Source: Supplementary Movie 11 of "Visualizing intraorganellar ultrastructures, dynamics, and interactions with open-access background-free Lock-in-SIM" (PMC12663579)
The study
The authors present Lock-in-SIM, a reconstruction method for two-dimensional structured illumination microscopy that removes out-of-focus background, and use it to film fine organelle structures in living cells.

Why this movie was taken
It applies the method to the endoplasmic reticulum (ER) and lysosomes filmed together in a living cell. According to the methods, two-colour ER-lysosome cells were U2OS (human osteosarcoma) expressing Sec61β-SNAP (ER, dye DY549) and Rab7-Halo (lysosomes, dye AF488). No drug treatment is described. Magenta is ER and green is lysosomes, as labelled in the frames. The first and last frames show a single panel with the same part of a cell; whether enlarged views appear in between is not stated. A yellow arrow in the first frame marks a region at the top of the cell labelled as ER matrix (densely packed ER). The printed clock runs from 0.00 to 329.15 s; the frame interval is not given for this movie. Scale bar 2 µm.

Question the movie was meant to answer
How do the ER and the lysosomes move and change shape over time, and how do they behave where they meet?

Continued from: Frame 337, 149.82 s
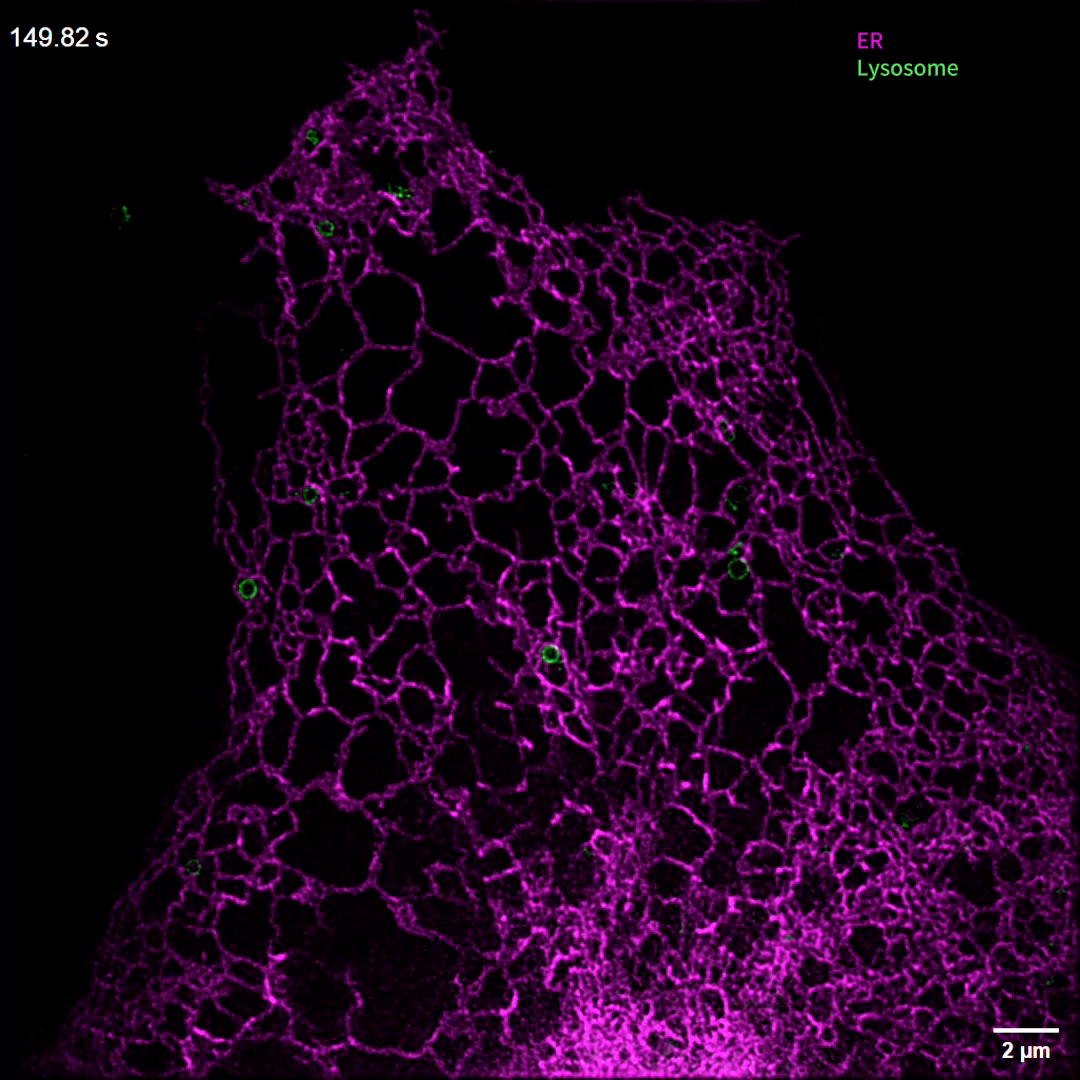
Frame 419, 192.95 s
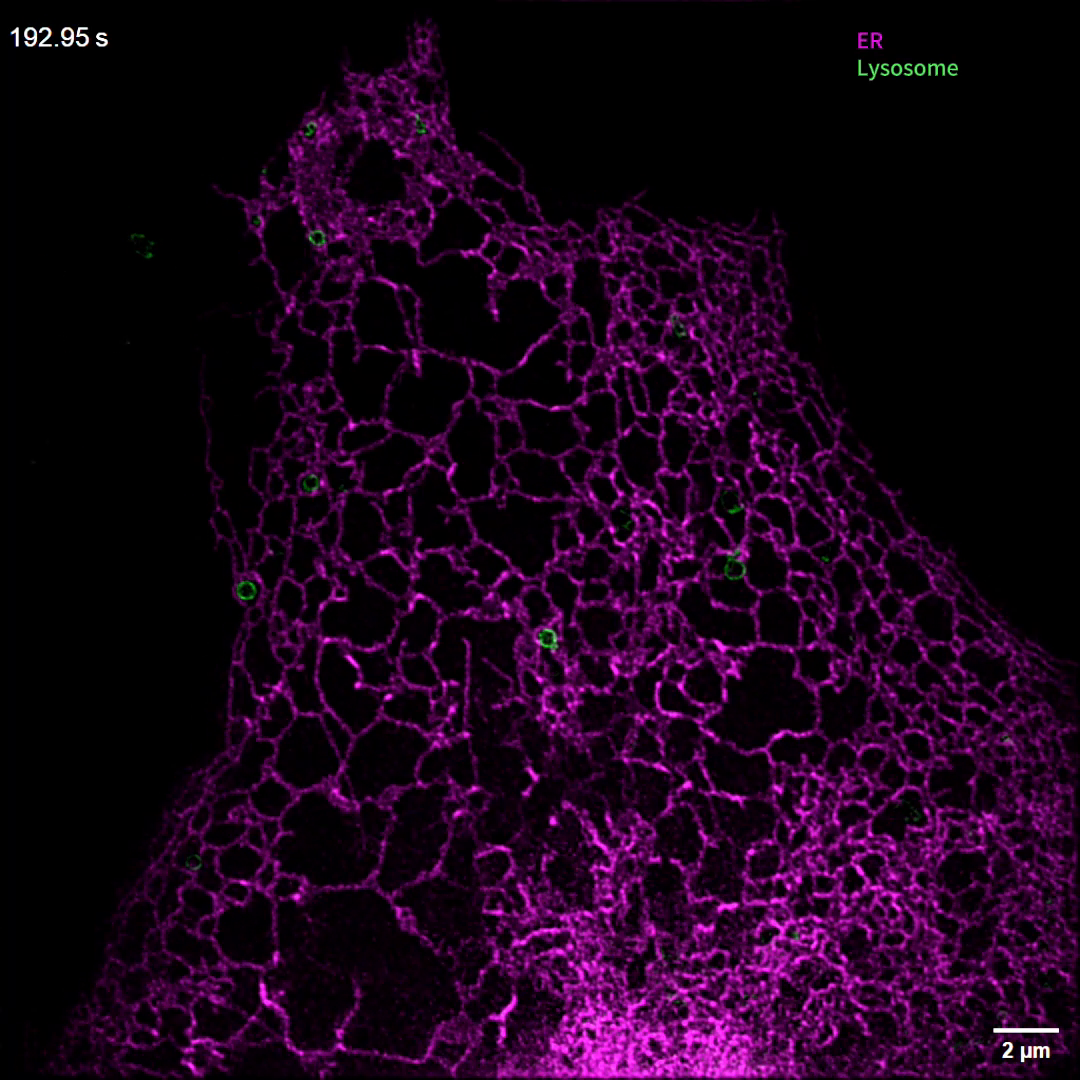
Lysosomes keep crossing dense ER, so the matrix is a medium they can move through rather than a trap. The earlier runner, on the gap side of the tip matrix, shifts about 1.5 µm sideways by 163 s, then turns tipward for over 2 µm, skirting the matrix. Another enters the dense patch near the broad edge, covering about 2.3 µm by 163 s before slowing to a creep, perhaps through motor release or crowding. Of two other tip lysosomes, one barely shifts, while the other steps about 0.9 µm sideways by 170 s and comes most of the way back by about 182 s. The large edge ring, enclosed by ER, hardly moves, so motor engagement probably sets who travels.

The tip ER now clears a round opening nearly 2 µm wide by about 186 s while the matrix alongside becomes denser, which fits local membrane redistribution. The edge patch loosens toward polygons.

In the gap, a tubule detaches, showing a free end at 157 s, and the polygons are re-linked by 163 s, probably by renewed fusion. A free stub from the upper rim persists and has lengthened by 193 s.

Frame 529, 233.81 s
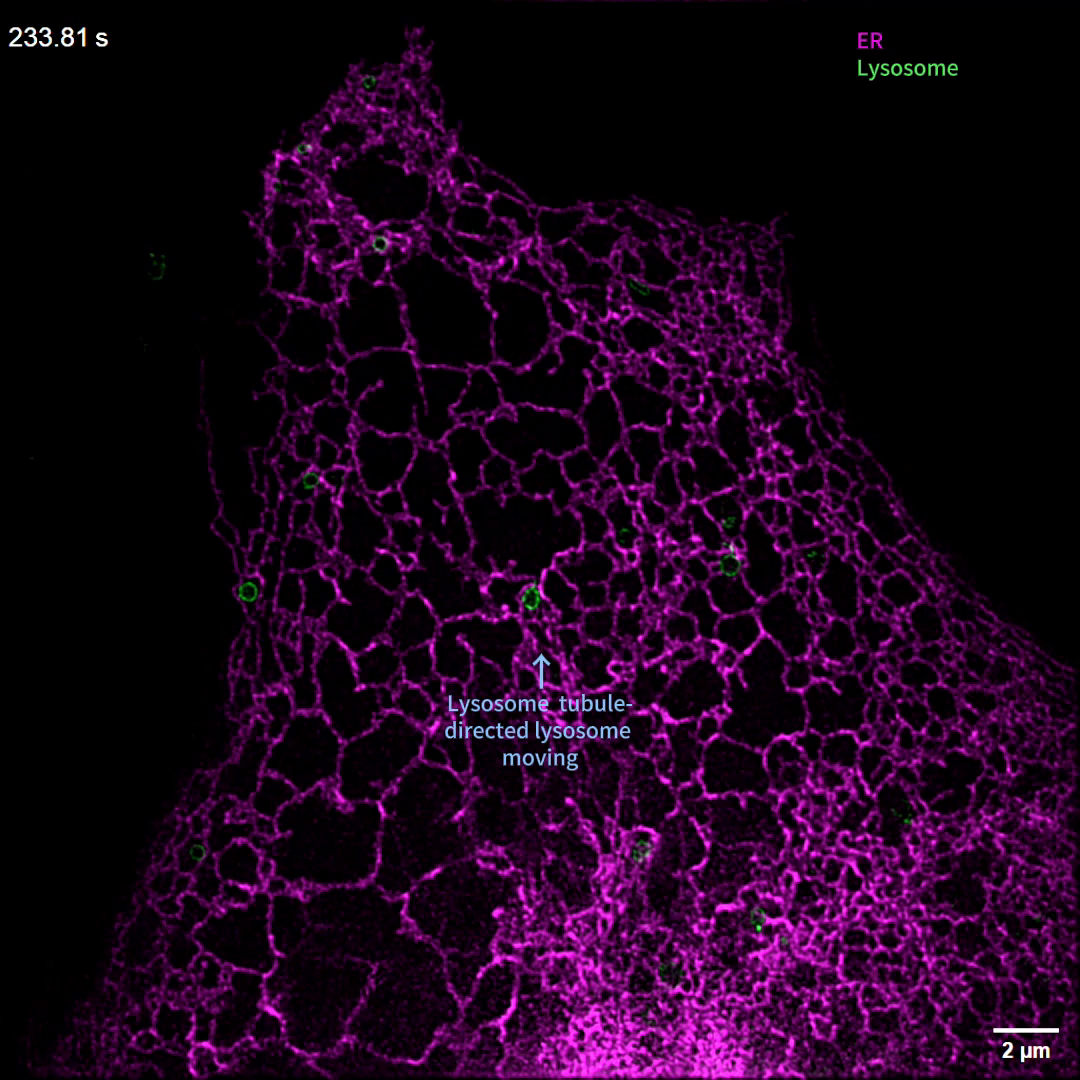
The mid-cell lysosome switches abruptly from pausing to transport. It stays nearly fixed beside ER until about 231.5 s, then moves roughly 1.2 µm tipward by 233.8 s, about 0.5 µm/s, to an ER junction bordering a large polygon. The authors label this as movement directed by a lysosome tubule, and a short Rab7-positive point does project from the front of the ring at 231.5 s, before the move, and at 233.8 s. A motor could pull that point ahead with the body following, though no motor is labelled. ER strands already lay along the path, which fits a shared microtubule.

Other runs are also episodic: a lysosome at the base of the tip matrix waits until about 213 s, then moves nearly 2 µm by 222 s, and the earlier runner, on the far side of the tip opening, advances about 1.4 µm through tip matrix at 200–204 s. Another, first clear in the deep dense ER near 222 s, heads outward, where ER now curves around its front. The large edge ring stays put.

The tip matrix keeps loosening: a strand divides its opening for about 10 s near 213 s and is lost, the opening widens to about 3 µm, and the neighbouring dense band breaks into polygons. In the gap, a tubule now spans where the stub hung, probably through extension and fusion.

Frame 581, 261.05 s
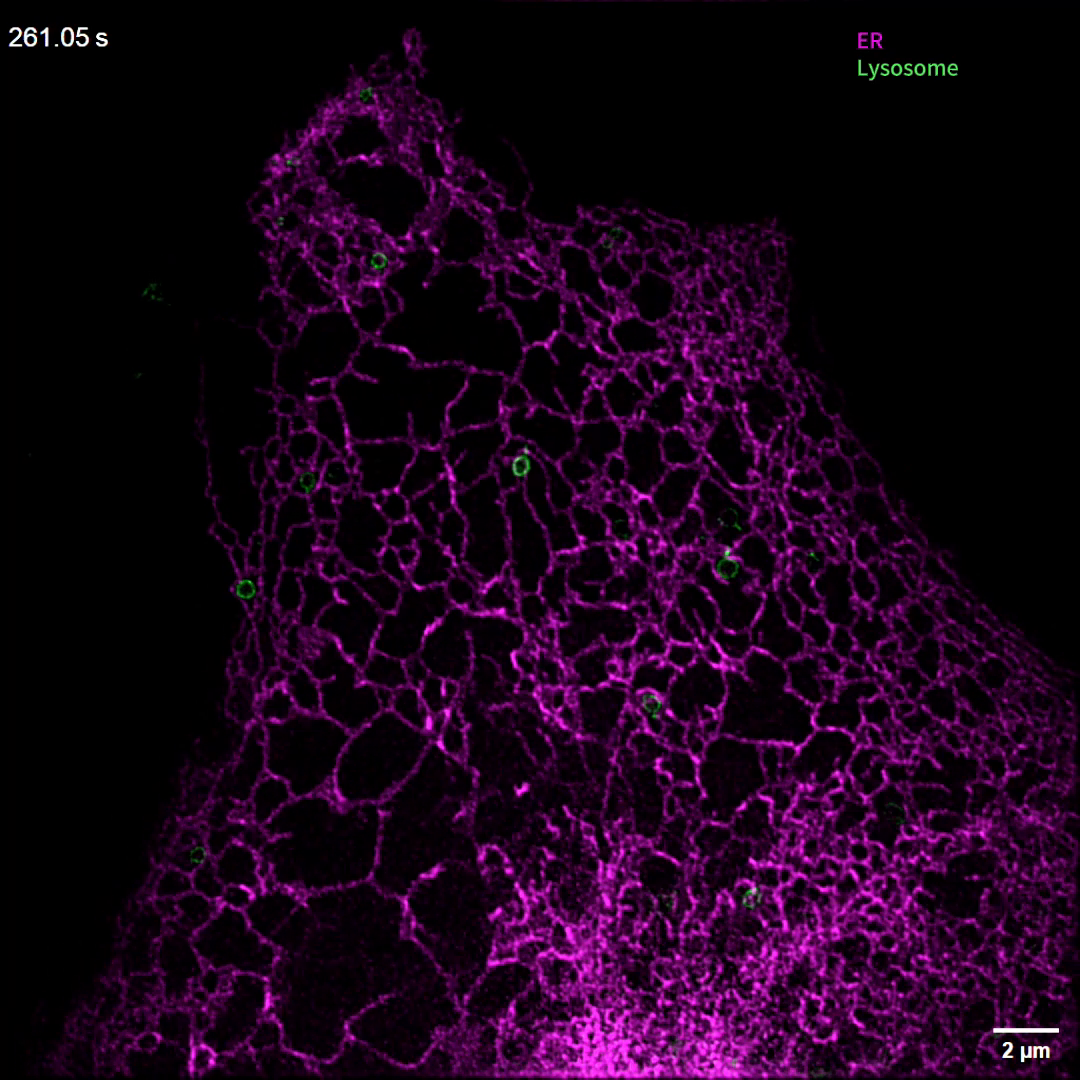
The mid-cell lysosome pauses again, then runs with ER drawn out behind it. It barely moves until about 238 s, covers roughly 2.3 µm tipward between 241 and 247 s (about 0.35 µm/s), then creeps another 1.2 µm beside ER. A Rab7-positive point about 0.3 µm long leads it throughout, which supports the authors' tubule-directed reading. Its route crosses the large polygon, whose interior on this path holds no ER until 241 s; by 245–247 s two strands over 1.5 µm long run from the polygon's rim to the back of the ring. ER appears only as the body passes, so the lysosome probably tows a loop of ER from the rim, as a tethered organelle would. ER growing separately along the same microtubule is less likely but not excluded.

The lysosome leaving the deep ER also runs then slows: nearly 2 µm outward by 238 s, then progressively less, ending beside a small ER loop. At the broad edge, the lysosome in the loosened patch moves nearly 2 µm toward the margin from 250 s. Neighbouring rings hardly move.

The ER both extends and disconnects. A tubule reaches about 2 µm beyond the broad margin by 256 s, while in the gap a dividing strand is lost by 261 s, merging two polygons and leaving a stub, probably by detachment or retraction. The tip matrix keeps its large opening.

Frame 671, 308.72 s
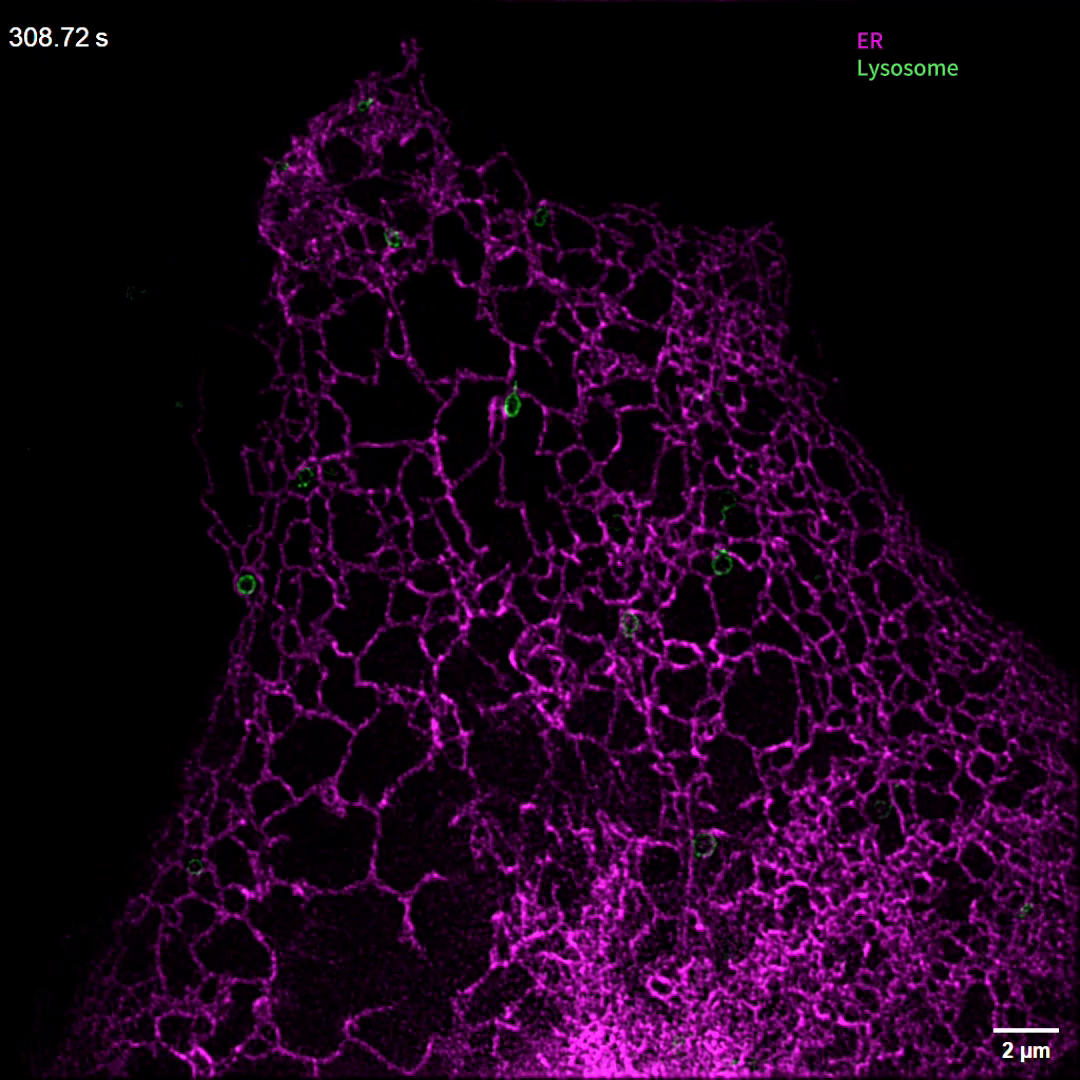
The mid-cell lysosome keeps moving behind its Rab7-positive tubule, but slowly. It creeps about 1.9 µm tipward, roughly a tenth of its earlier run speed, and by 308.7 s its elongated body carries a thin point along an ER tubule ahead. A motor probably pulls that point while ER contacts or the narrow passage resist the body, though which of them slows it is not visible. The lysosome from the deep ER also creeps, about 2.5 µm outward, staying beside ER, and the one at the broad margin moves about 2.3 µm along that margin toward the tip, stretched along its path, mostly by 286 s.

At the base of the tip matrix, a lysosome advances about 1.7 µm by 277 s, then backs up over 1 µm by 293 s and stops. Opposing kinesin and dynein could cause this, as could displacement by the remodelling ER.

The tip matrix partly recovers: ER strands divide its large opening and a dense, perforated patch returns beside it, so loosening is reversible. The tubule beyond the broad margin now closes a polygon, probably by fusing with neighbouring ER.

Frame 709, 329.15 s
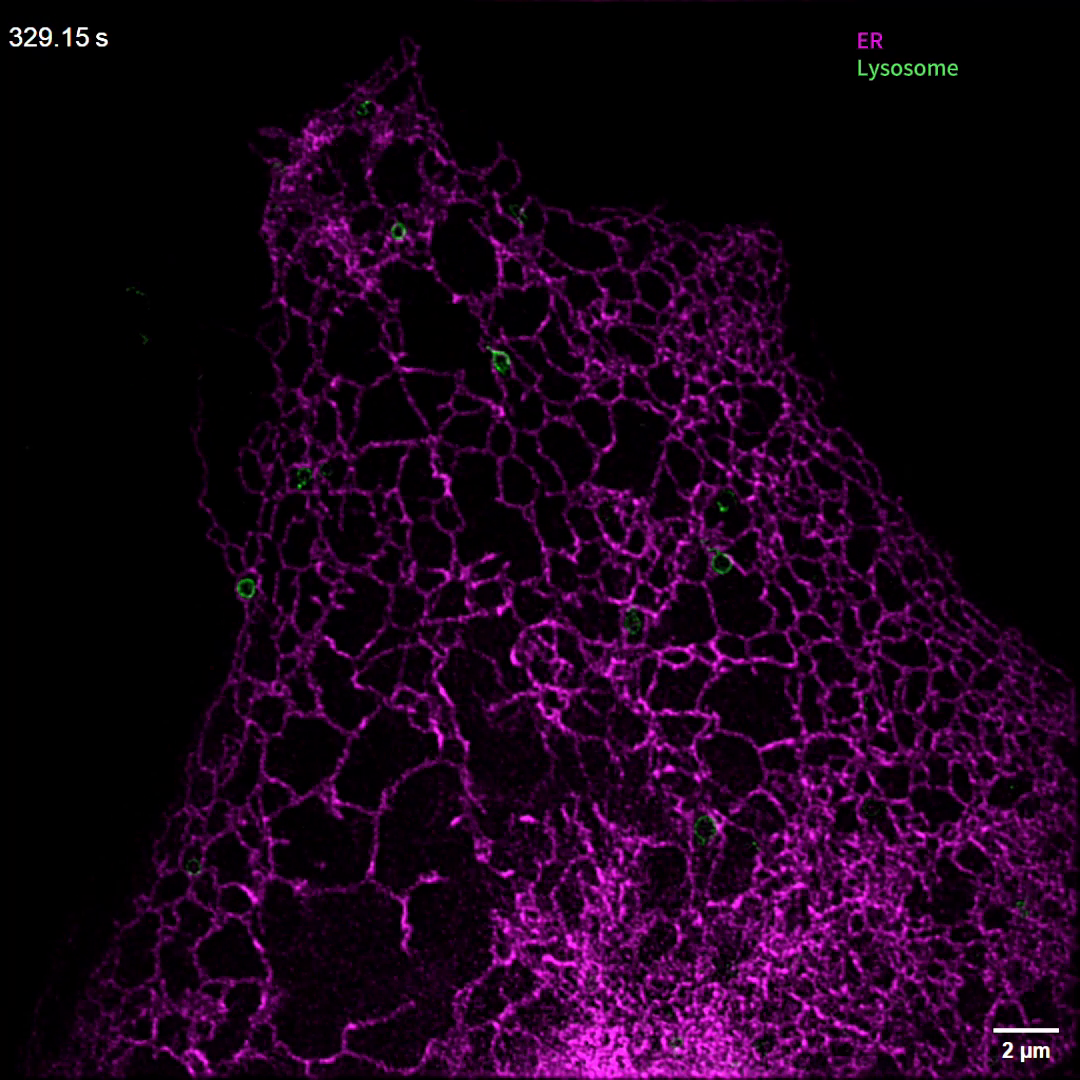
The mid-cell lysosome again pauses before it moves. It stays at its ER junction until about 315 s, then creeps roughly 1.4 µm tipward along the ER rim of the large polygon, still carrying a short Rab7-positive point at its front. This fits a motor pulling the leading membrane while an ER contact or narrow passage holds back the body until it yields, though neither motor nor tether is visible. Behind it, long, narrow ER loops become shorter, rounder polygons, probably as tension relaxes and junctions slide or fuse.

Most other lysosomes shift by less than about 0.7 µm, and the large edge ring stays put even as nearby ER rearranges. Above the dense deep ER, long parallel tubules give way to shorter cross-links, and the tip keeps dense patches beside open polygons.

Across the movie, lysosomes move episodically along or beside ER that continually remodels. Their repeated pairing, and the ER strands that twice trailed a running lysosome, support functional contact, though shared microtubules could explain much of the rest.

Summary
The ER is a continuous membrane network whose tubules extend, slide, detach and fuse, while Rab7-positive lysosomes travel through it, probably carried by motors on microtubules that also shape the ER. In the gap behind the tip, a tubule about 3 µm long spanned the space by 34 s and then slid sideways to become its border by 48 s; at 100–102 s another, with a visible free end, grew across to a halted lysosome. The tip matrix loosened into polygons, formed an opening about 3 µm wide by 234 s, then regained strands and dense patches by 309–329 s.

Lysosomes alternated between pausing and moving. One drew out a tubule beside ER and apparently shed it by about 16 s, then later ran about 6 µm to the tip matrix by 134 s; a second shed its tubule at 43–45 s. A mid-cell lysosome drifted only about 2 µm until 231 s, then travelled nearly 9 µm tipward by 329 s in runs and creeps, led by a short Rab7-positive point. Neighbours often stayed put, and a few moved the opposite way, which argues against bulk flow.

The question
The movie answers this partly. It shows clearly how both organelles move and change shape: the ER remodels within seconds and its matrix loosens reversibly (0, 61, 234 and 329 s), while lysosomes move episodically and tubulate (11–16, 34–45 and 231–329 s). Where they meet, lysosomes pause beside ER, follow ER-lined paths (118–134 s) and pass through or around dense matrix (59–61 and 150–204 s). ER also trails running lysosomes: a second strand at 123–125 s and, more clearly, a loop drawn into an ER-free polygon at 241–247 s. This is best read as towing, in line with reports that contacts with late endosomes and lysosomes help remodel the ER [PMC8355327].

The movie does not show that the ER causes fission, or prove that a tether links the two organelles. The first fission product did lie with one end at ER, but ER is so widespread that proximity is weak evidence, and neither microtubules, motors nor tethers are labelled.

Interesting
1. The large lysosome at the cell edge shifts only about 0.4 µm in 329 s while its ER surroundings rearrange. It may be anchored, or lack active motors. The immobility is clear, the cause unknown. Microtubule and actin labels, tether depletion (VAPs, for example) and forced kinesin recruitment would help separate these.

2. A knob-like ER end in the gap moves less than 0.4 µm from 0 to about 80 s, although the strands that join it slide and swap around it. The tip may be pinned to a microtubule end, an adhesion or an unlabelled organelle. It can be followed frame by frame, so I am fairly sure it is one structure; the anchor is a guess. Faster imaging with EB1, adhesion and mitochondrial markers could test this.

3. Large ER-poor spaces beside the dense deep ER persist from 0 to 329 s, although strands cross them at times. Other organelles may exclude ER there, or ER may lie outside the focal plane; my confidence is low. Volumetric imaging with mitochondrial and cytosolic markers would distinguish these.

